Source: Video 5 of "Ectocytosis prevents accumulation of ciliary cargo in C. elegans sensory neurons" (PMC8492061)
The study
The authors put fluorescent tags on membrane proteins in the ciliated sensory neurons of C. elegans hermaphrodites and image the nerve endings and the glial cells around them, in living animals, to study how ciliary membrane material is handled.

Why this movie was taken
It is a live recording of one neuron, ASER, which expresses the tetraspanin TSP-6 fused to wrmScarlet (gcy-5 promoter, overexpressed). The animal is a day 1 adult immobilised with 10 mM tetramisole. Left panel: TSP-6-wrmScarlet in magenta and cytoplasmic CFP in the amphid sheath glia (AMsh) in cyan. Right panel: inverted grey, apparently the wrmScarlet channel alone (the caption does not say). The yellow arrowhead marks the periciliary membrane compartment (PCMC), at the base of the ASER cilium; the dashed arrow points towards the AMsh cell body. Single confocal plane, 2.84 s between frames, printed clock 0 to 365 s. Scale bar 5 µm.

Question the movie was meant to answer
How does the TSP-6-labelled membrane at the ASER ending behave over several minutes, relative to the AMsh glia?

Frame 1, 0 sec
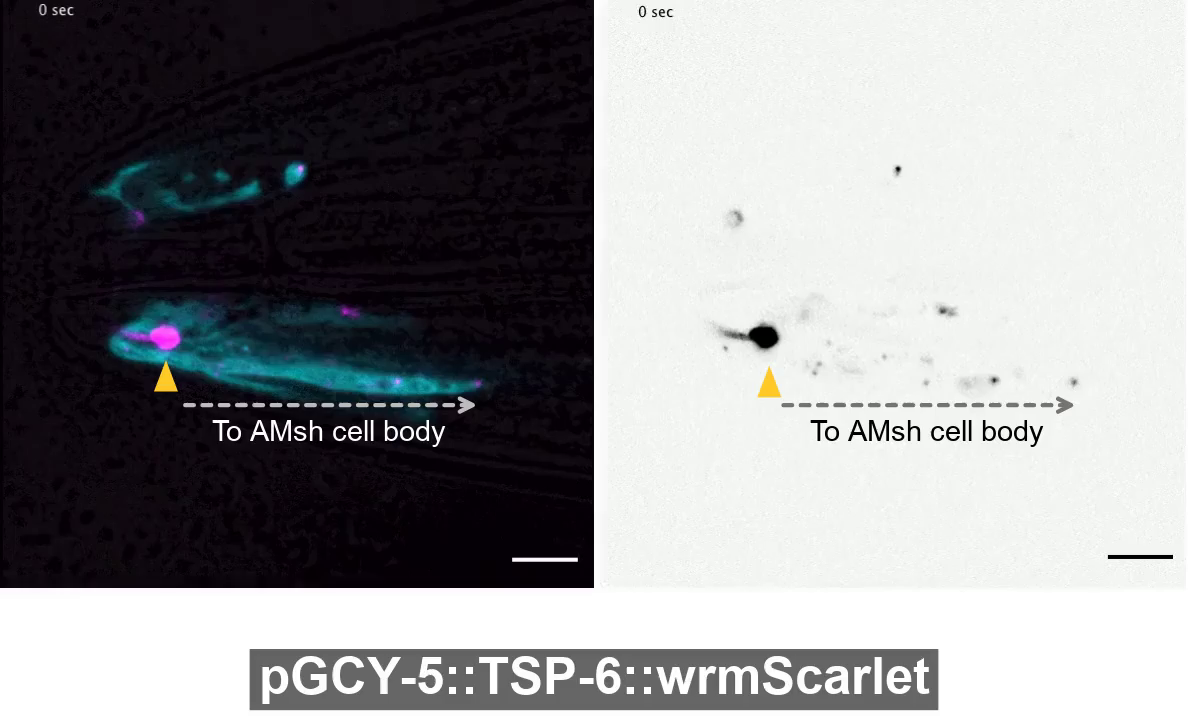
ASER is a salt-sensing neuron whose dendrite ends near the nose in a cilium. At the cilium's base, the PCMC is where membrane cargo is normally delivered, sorted into the cilium or retrieved by endocytosis. The AMsh glia wraps this ending and helps form the channel around the amphid cilia, while its process runs back to a distant cell body. Tetraspanins such as TSP-6 sit in membranes and are often enriched in extracellular vesicles, so the fusion reports where ASER-derived membrane goes. The movie tests whether that membrane stays, is recycled within the neuron, or leaves for the glia.

At the start, ASER holds most of its visible TSP-6 in a PCMC about 2 µm across, with a thinner, weaker cilium extending noseward, all surrounded by AMsh cytoplasm. Overexpression probably adds to this load. AMsh already appears to contain small TSP-6 puncta along its process, some more than 20 µm behind the PCMC, suggesting earlier transfer from ASER. One plane cannot prove that every punctum is inside the glia; some could be dendritic carriers, although no continuous labelled dendrite is evident. The opposite amphid glia also has a few spots, whose origin is unclear. Movement and release cannot yet be judged.

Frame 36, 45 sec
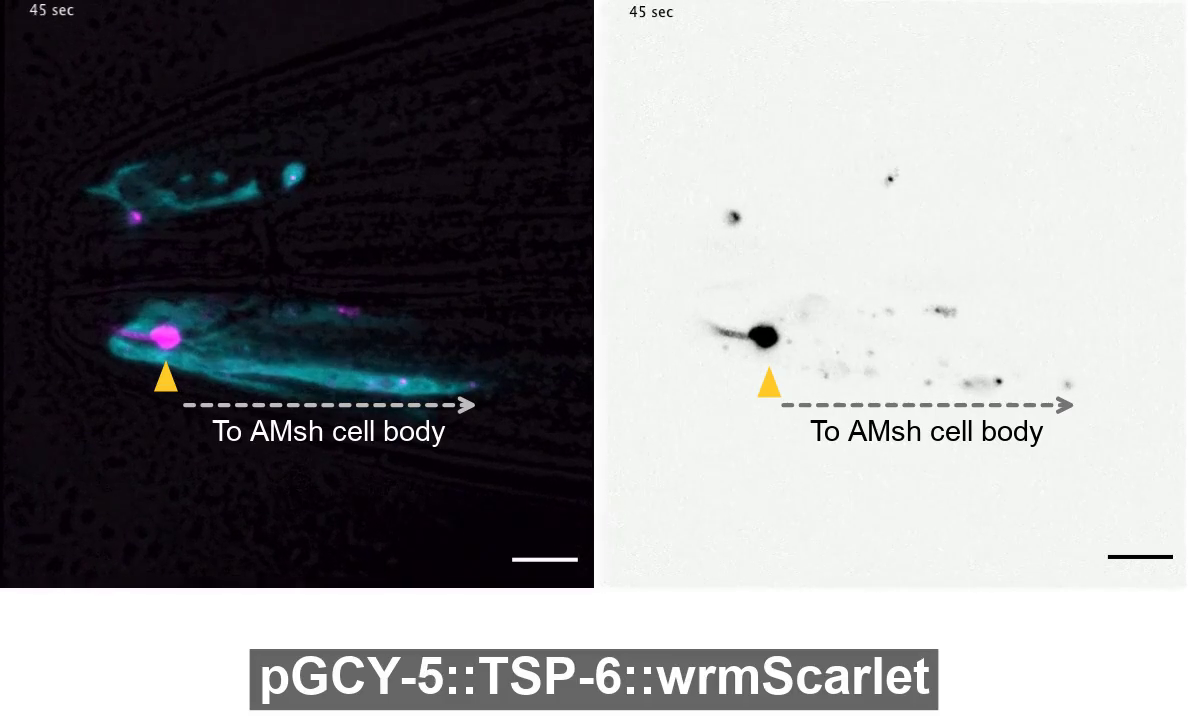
ASER keeps its large TSP-6 store in place, while some puncta behind it begin to move slowly toward the cell bodies. The PCMC holds its size and no bud is seen on it. A punctum does appear at 30 s, close behind the PCMC and already separate, then stays put. It could have been released between images or have entered the plane, so it is not evidence of export by itself.

The other puncta behave as separate carriers. One, about 7 µm behind the PCMC at 20 s, moves steadily away from the nose by more than 1 µm by 45 s, roughly 0.05 µm/s. It lies where CFP is weak, so it could be in AMsh or in the ASER dendrite; both lead back the same way. The bright punctum about 18 µm down the AMsh process barely moves and may be tethered or held in a larger endosome. The most distant punctum flickers, probably around the edge of focus.

In the opposite glia, a punctum shifts by nearly 1 µm within a CFP-filled swelling, dims, then is visible again, as a vesicle jostling in cytoplasm would. The ring-like spot near that glia's tip becomes brighter and more compact, probably by moving into focus. Earlier transfer remains an inference.

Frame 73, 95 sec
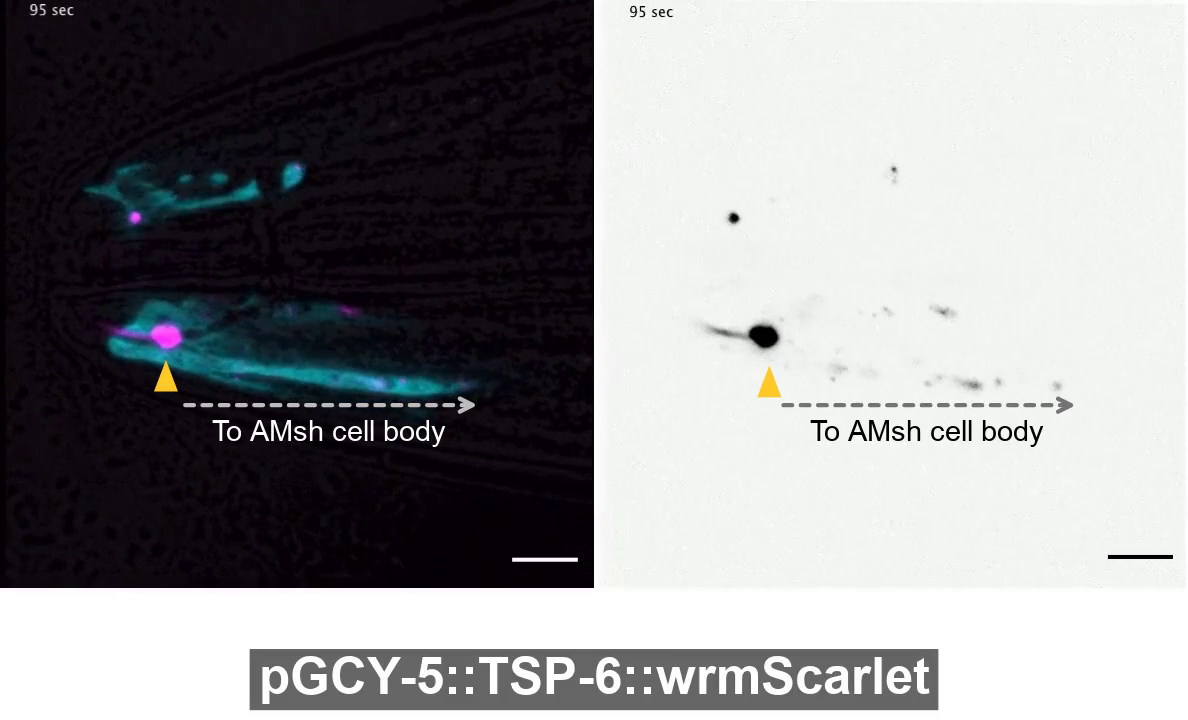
ASER still keeps a large TSP-6-rich membrane store in its PCMC. No bud separates from it over these 50 s, so the movie has not caught export, though turnover too small to see against so bright a compartment remains possible. The punctum just behind the PCMC stays parked and fades. The cilium looks narrower and its visible part reaches almost 1 µm farther noseward while its base dims, which fits a slight tilt relative to the focal plane better than growth.

The slow-moving punctum behind the PCMC continues to about 9 µm by 60 s, then is lost. It covered about 2 µm in 40 s, slow but in one direction, away from the nose.

In the AMsh process, the bright punctum about 18 µm behind the PCMC holds its place but dims from about 70 s and is weak by 95 s, while a broader TSP-6 patch about 2 µm noseward becomes more distinct. No punctum is seen crossing between them, so fusion or cargo transfer would be a guess; separate carriers leaving and entering the plane are simpler. CFP appears reduced around some of these puncta, which would fit membrane-bound glial compartments such as endosomes.

The opposite glia's punctum shifts within its swelling and fades.

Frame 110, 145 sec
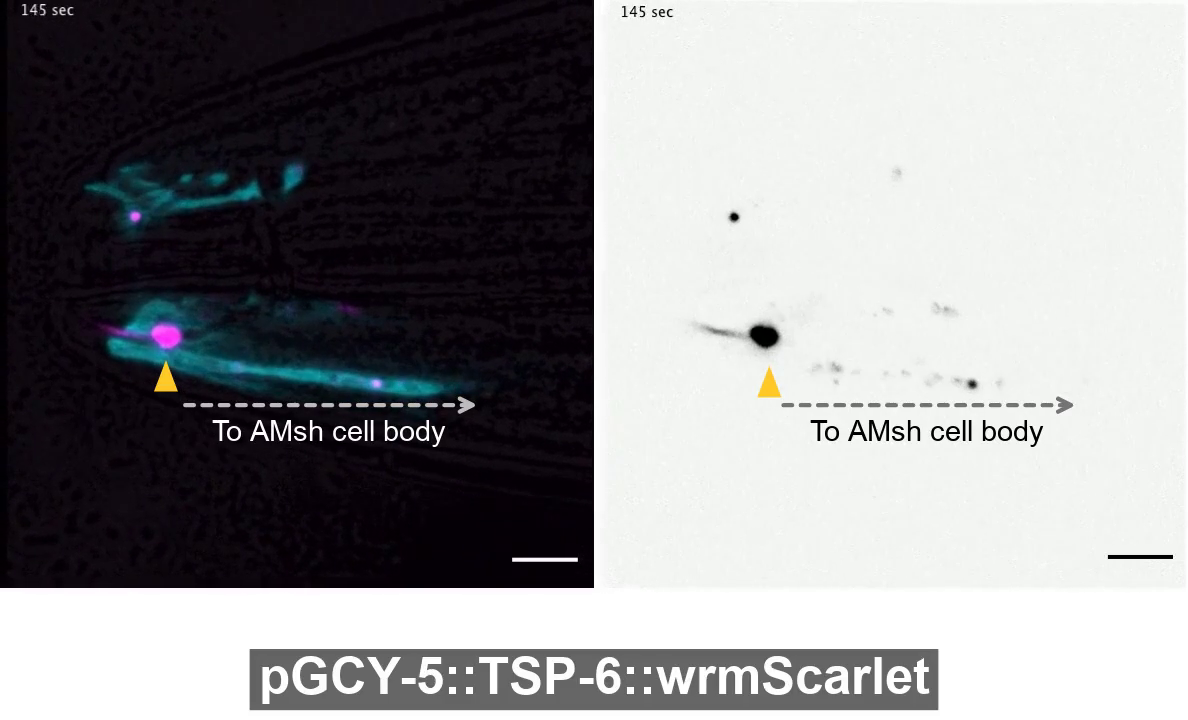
ASER keeps its TSP-6 store: the PCMC holds its shape with no bud visible at the base, so export is still not caught. Slightly more of the outer cilium comes into view as its base dims, continuing the apparent tilt.

The main change is in the AMsh process, where two places gather bright TSP-6. The diffuse patch about 16 µm behind the PCMC becomes a compact, bright punctum by about 110 s, then stays within roughly its own width through 145 s. The hazy cluster about 5.5 µm behind the PCMC also condenses into one brighter spot. Endosomes settling into the focal plane would explain both most simply; clustering or fusion of smaller carriers is possible, but no merger is seen. CFP continues around the main punctum, supporting a location within AMsh cytoplasm, and its long pause suggests tethering or confinement.

The most distant punctum, about 23 µm behind the PCMC, creeps roughly 1 µm toward the AMsh cell body between about 90 and 135 s while fading from view. Nearer the PCMC, small puncta regroup without clear net progress. Those along the opposite margin, where CFP is faint, also stay in place; they are less securely glial and could be carriers in the ASER dendrite.

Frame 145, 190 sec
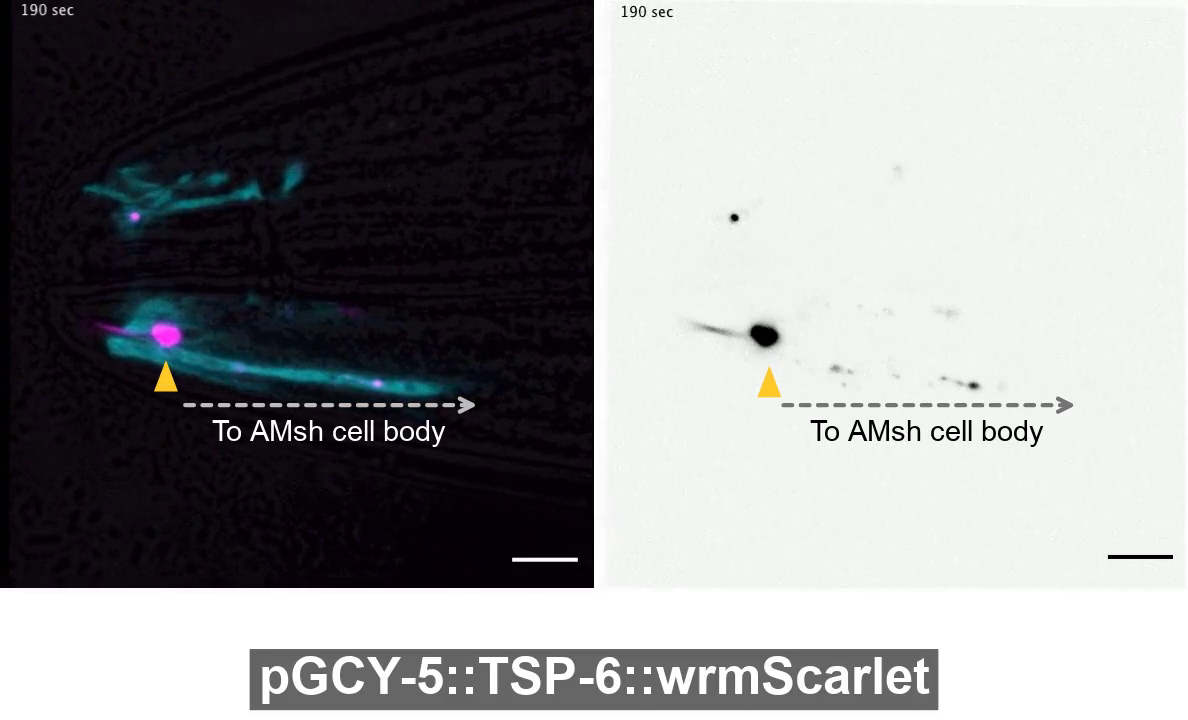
ASER still holds its TSP-6 at the ciliary base, while AMsh keeps its two brightest puncta parked and lets smaller ones creep beside them. The PCMC shows little change over these 45 s and no bud is seen. Just past the halfway point, release is still not caught, so if ASER exports membrane it does so rarely, out of this plane, or in packets too small to see beside so bright a store.

In the AMsh process, the bright punctum about 16 µm behind the PCMC shifts by no more than its own width, strengthening the case for a tethered or crowded endosome. Weaker TSP-6 signal trails noseward from it for 2–3 µm from about 150 s, with distinct spots along it. The outermost spot creeps about 0.7 µm closer to the main punctum by 190 s. These could be small carriers in a line or a beaded tubule; neither docking nor fusion is resolved.

The bright spot about 5.5 µm behind the PCMC stays put but stretches on its cell-body side from about 165 s, and by 190 s a separate smaller punctum sits 1 µm behind it. It may have pulled away from that compartment, or been a neighbour now resolved. The compact spot near the opposite glia's tip also stays put.

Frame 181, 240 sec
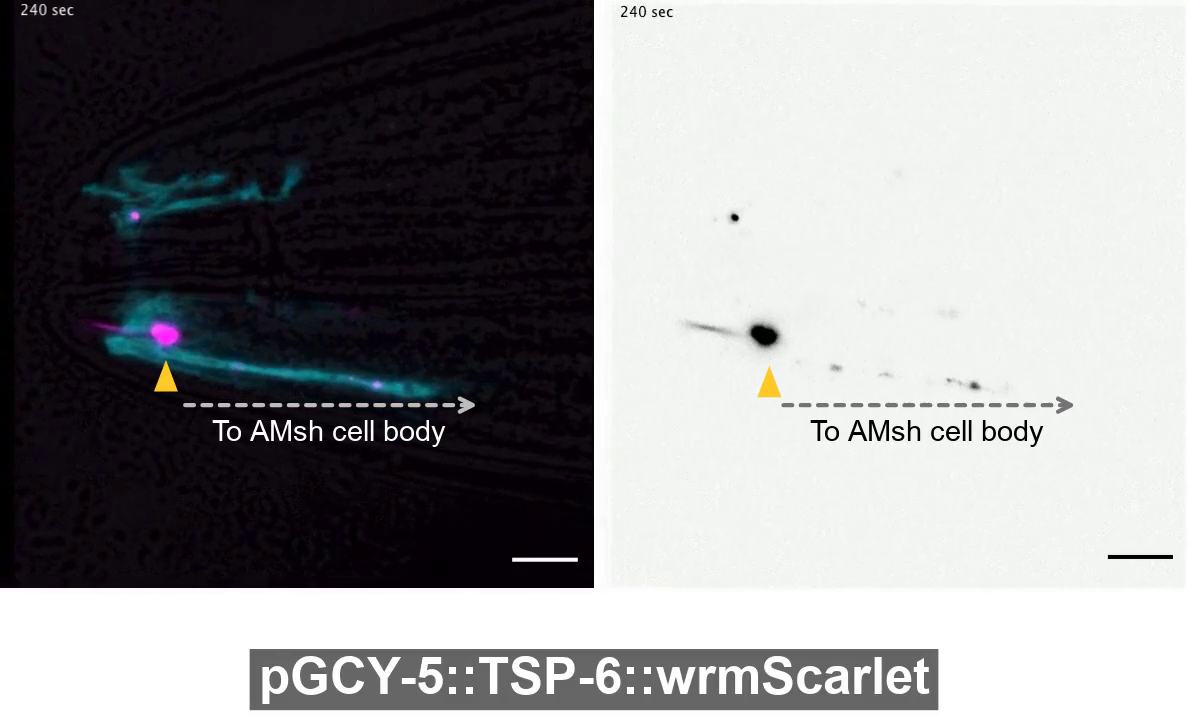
AMsh now moves a punctum toward its cell body, the clearest directed movement so far, while ASER keeps its TSP-6 store at the ciliary base with no bud. The small punctum that had separated from the bright spot 5.5 µm behind the PCMC travels from about 6.6 to 9.5 µm between 190 and 230 s, slowly at first and then with a step of about 1 µm in 5 s, and pauses there. It stays within the CFP-filled process, so a carrier in AMsh is likely. Its mean speed, about 0.07 µm/s, is far below the roughly 1 µm/s reported for engulfed AFD fragments in AMsh (PMC8079151); brief motor-driven steps between pauses could explain that. The compartment it left is dimmer around the edges but holds its place.

The main punctum about 16 µm behind the PCMC again stays parked and dims slightly, with a separate spot still about 2 µm noseward.

The ASER cilium shows more of its outer part while its link to the PCMC fades, and the brightest part of the PCMC shrinks slightly; tilt, focus and bleaching explain these better than remodelling. A faint CFP ribbon begins to appear between the two glial tips as the plane shifts. The process also has CFP-poor gaps without obvious TSP-6, probably other organelles, so CFP exclusion alone does not identify ASER-derived cargo.

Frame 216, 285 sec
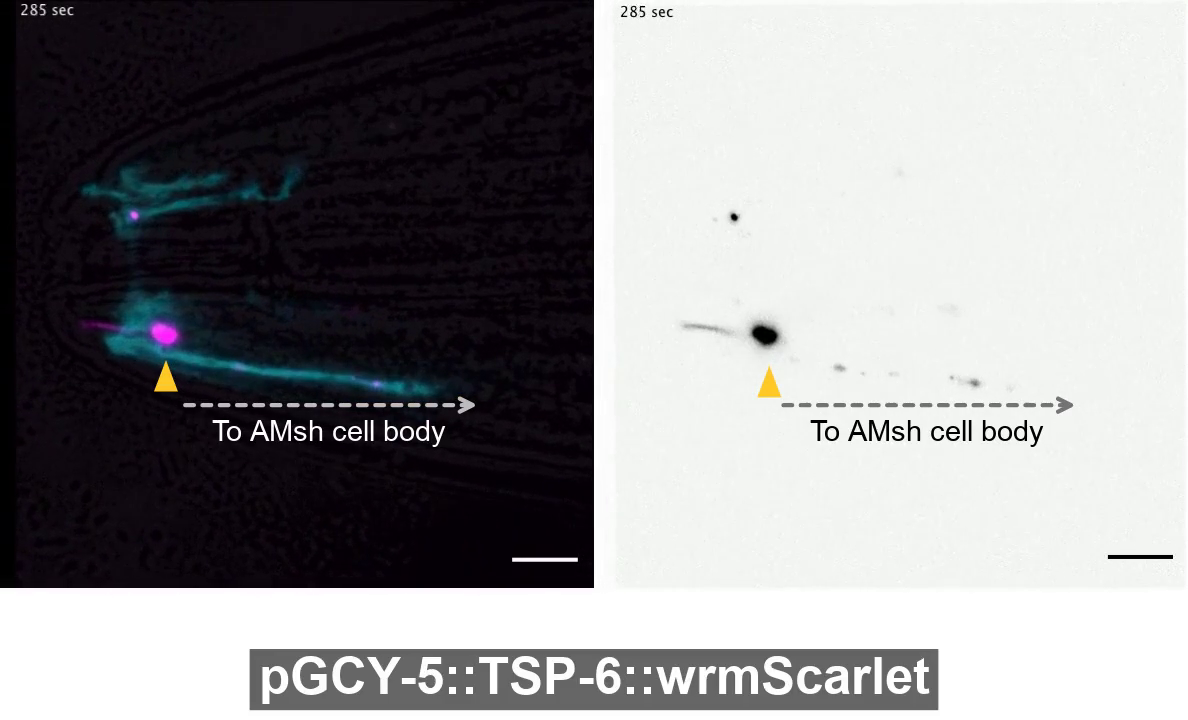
ASER still holds its TSP-6 store at the ciliary base, and AMsh keeps its brightest puncta parked. The PCMC shows no bud or departing vesicle, but its brightest core shrinks by about 15%. The opposite glia's spot and the CFP in the AMsh process also decline, so bleaching and focus are likelier causes than export. The cilium keeps its visible length but dims, with no sign that it is shedding its tip in this plane.

In the AMsh process, the carrier that had travelled to about 9.5 µm behind the PCMC now stays there, fading and breaking into two or three faint spots. This could be a cluster of small vesicles loosening, or one stretched carrier drifting out of focus. The main punctum stays put but ends dimmer and more elongated, while the small spot on its noseward side creeps about 0.4 µm closer to it. Small shifts through the focal plane, plus some bleaching, explain the dimming better than degradation or cargo loss. The spot nearest the PCMC holds its place until a small, unsteady shift from about 260 s.

The spots along the opposite margin, where CFP is faint, also weaken without visibly travelling. Whether they belong to AMsh or the ASER dendrite remains open.

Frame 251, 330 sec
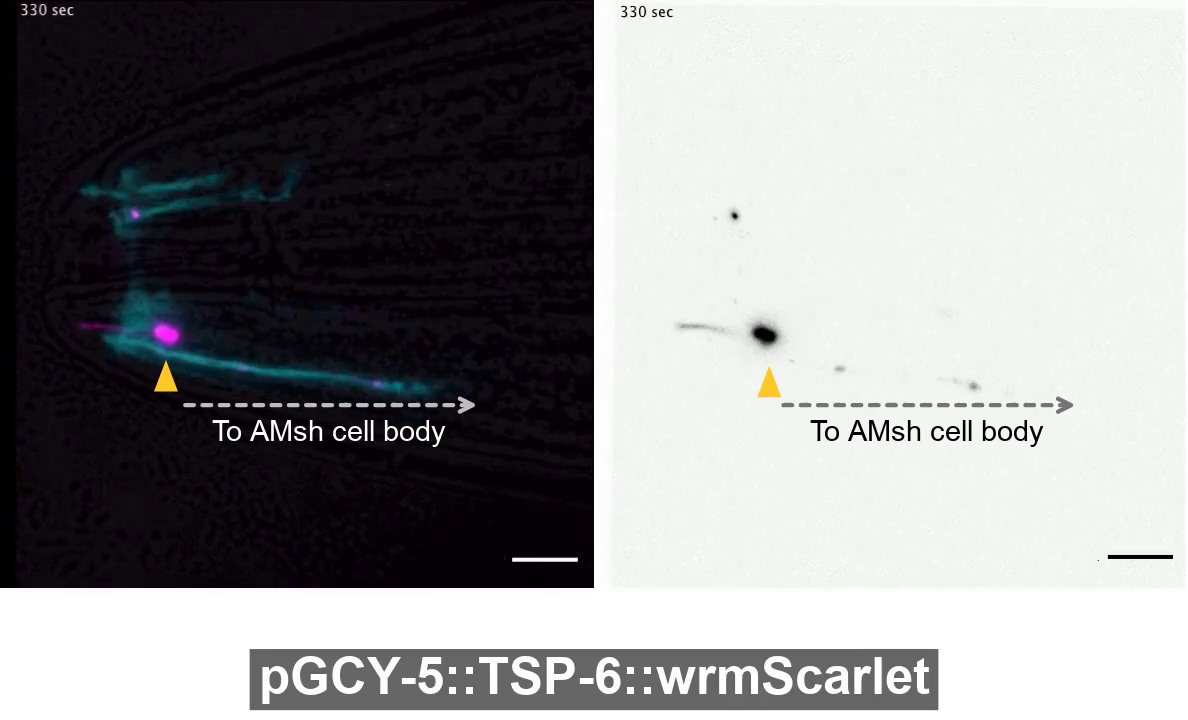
ASER's TSP-6 store stays at the ciliary base but its bright core shrinks by about a quarter in 45 s, without a neck or a separating vesicle. The opposite glia's spot, in another part of the head, also shrinks, so bleaching and focus can account for much of this; the movie cannot say whether some membrane also leaves. The core becomes oblique, with a faint waist. The outermost cilium comes further into view as its link to the PCMC fades more, as a continuing tilt through the focal plane would do; growth or disassembly is not needed.

In the AMsh process, the main punctum holds its place while dimming. The spot nearest the PCMC dims slightly and sits a few tenths of a micrometre farther back. The small spot noseward of the main punctum comes within about 1.5 µm of it by 310 s, then gives way to a faint thread; fusion is not resolved. The spots left by the earlier moving carrier fade almost completely, as do those along the opposite margin. Loss in all these places points to bleaching and focus more than coordinated degradation, though acidic glial endosomes could contribute. A faint CFP ribbon now plainly links the tips of the two amphid glia, showing that the plane has reached another level of the nose.

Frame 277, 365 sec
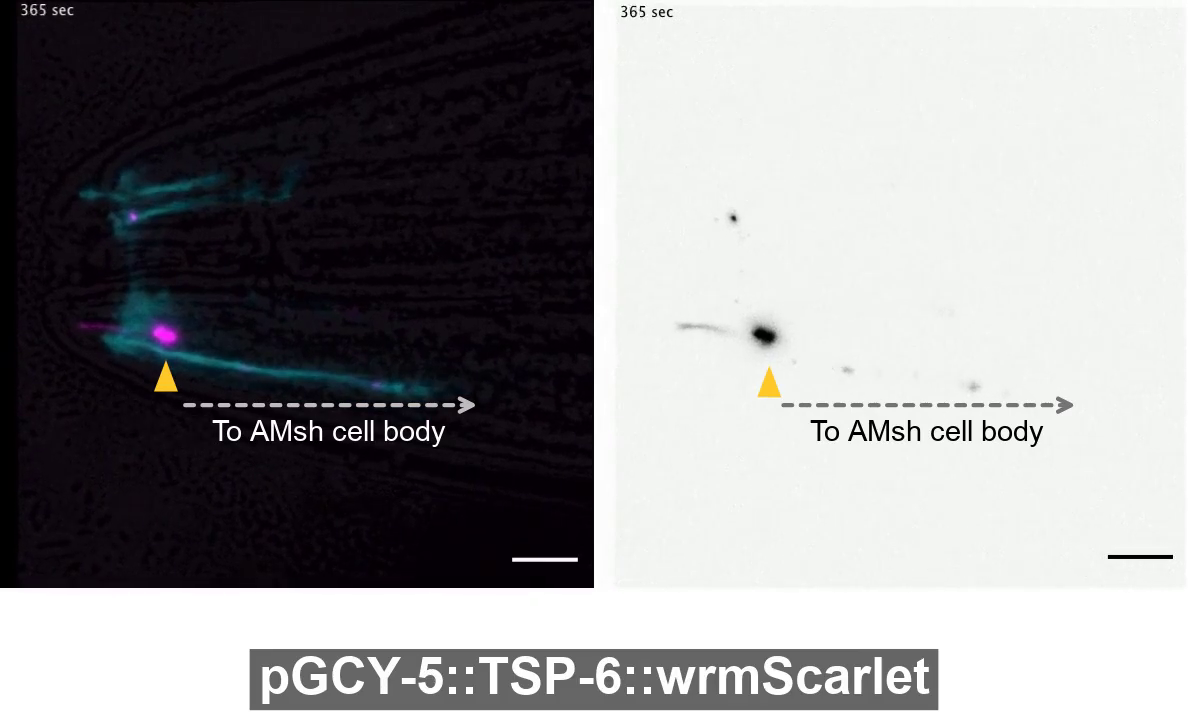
ASER ends the recording with its TSP-6 store still at the ciliary base, though its bright core is clearly smaller than at the start of this interval. The faint waist deepens from about 340 s, giving a two-lobed outline, but the lobes stay joined and nothing leaves. Because the core was too bright to show any inner structure earlier, dimming may be revealing two lobes that were already there; an early bulge is possible but less supported. The cilium keeps its visible length and dims.

In AMsh, the punctum about 6 µm behind the PCMC creeps only 0.2–0.3 µm toward the cell body, little more than the jitter between images. The main punctum dims in place, and the faint thread on its noseward side is lost by about 355 s. The opposite glia's spot also weakens, again fitting bleaching and focus.

Over six minutes, the movie supports a persistent ASER store beside mostly parked puncta along AMsh, with a few smaller ones moving slowly toward the cell body. That direction fits glial transport, but the neuron's dendrite leads back the same way. Transfer from neuron to glia remains an inference: neither release nor uptake was caught in this plane.

